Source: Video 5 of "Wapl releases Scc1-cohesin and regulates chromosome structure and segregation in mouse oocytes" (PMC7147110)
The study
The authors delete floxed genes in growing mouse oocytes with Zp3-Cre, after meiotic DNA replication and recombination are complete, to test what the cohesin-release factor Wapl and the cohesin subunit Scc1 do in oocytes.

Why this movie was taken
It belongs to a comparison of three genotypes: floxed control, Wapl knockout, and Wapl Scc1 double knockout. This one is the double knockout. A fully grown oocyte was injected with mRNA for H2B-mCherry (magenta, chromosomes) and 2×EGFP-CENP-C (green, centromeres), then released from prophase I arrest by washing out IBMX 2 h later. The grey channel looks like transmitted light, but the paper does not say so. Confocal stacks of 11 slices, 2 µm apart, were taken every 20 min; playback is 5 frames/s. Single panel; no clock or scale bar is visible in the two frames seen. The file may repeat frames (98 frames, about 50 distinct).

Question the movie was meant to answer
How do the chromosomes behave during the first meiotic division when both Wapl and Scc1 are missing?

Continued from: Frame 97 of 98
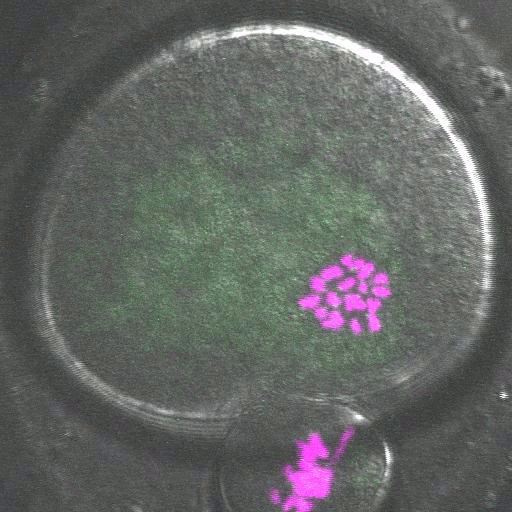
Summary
Falling cAMP after IBMX washout lets Cdk1 drive a fully grown oocyte out of prophase arrest. Rec8 cohesin and chiasmata normally hold bivalents together until separase acts. Each time point is shown twice, so the movie spans 16 h.

At the start, chromatin rimmed the nucleolus, with most CENP-C foci on or near it. The envelope broke down within about 20–40 min, and chromatin condensed into compact bodies. These spread into an open ring with many centromeres facing inward (frames 11–25), probably around a growing microtubule mass. For about six more hours (frames 31–61) they formed loose bands and opened out again. From about 9.3 to 10.3 h the chromosomes moved some 24 µm, first along the cortex and then partly toward it, and formed a compact plate. Anaphase I followed by about 10.7 h (frame 65), and a large polar body formed. Both sets clumped by about 11 h. The oocyte's set reopened into about 17–20 bodies and stayed undivided until 16 h, consistent with meiosis II arrest.

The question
Without Wapl and Scc1, chromosomes condense into compact, individual bodies, remain mobile, align and separate into two sets (frames 11–65). No bridge or lagging chromosome was visible at anaphase. The floxed control oocytes of this study look much the same, with compact bodies and clean gaps between the sets. The Wapl-only oocytes differ: bivalents are elongated, in one oocyte into long threads, and chromatin stretches between the separating sets. So the double knockout resembles the controls, consistent with Scc1 cohesin causing the defects of Wapl loss. The later count, close to 20 dyads (frames 79–97), suggests that sister cohesion survives, probably through Rec8.

CENP-C was too weak to show biorientation, sister pairing or equal segregation. One double-knockout oocyte, set against two controls and three Wapl-only oocytes, suggests a rescue but gives no frequency.

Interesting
1. The chromosomes moved about 5, 9 and 9 µm in the last three time points before anaphase. A floxed control also relocates quickly at this stage, so the movement is probably normal spindle migration. The polar body still looks larger than the controls', as it does in some Wapl-only oocytes. Confidence is high for the movement, low for a genotype effect on size. Label tubulin and actin, and compare polar body sizes across genotypes.

2. A tight plate was seen only just before anaphase, after hours of loose arrays. Both controls also keep open arrays until shortly before anaphase, so this is probably normal congression, partly seen end-on, not a defect. Confidence is moderate. Track kinetochores in 3D with a brighter centromere marker and Mad2, and sample more often near anaphase.

3. A thin chromatin strand reached toward the neck from about 13.3 h and persisted to the end, more than two hours. It appeared well over two hours after anaphase, which favours an arm drawn in later over an anaphase bridge. Confidence is high that it exists, low about its cause. Stain for ultrafine-bridge proteins, label midzone microtubules and score its frequency across genotypes; chromosome spreads would check for missegregation.

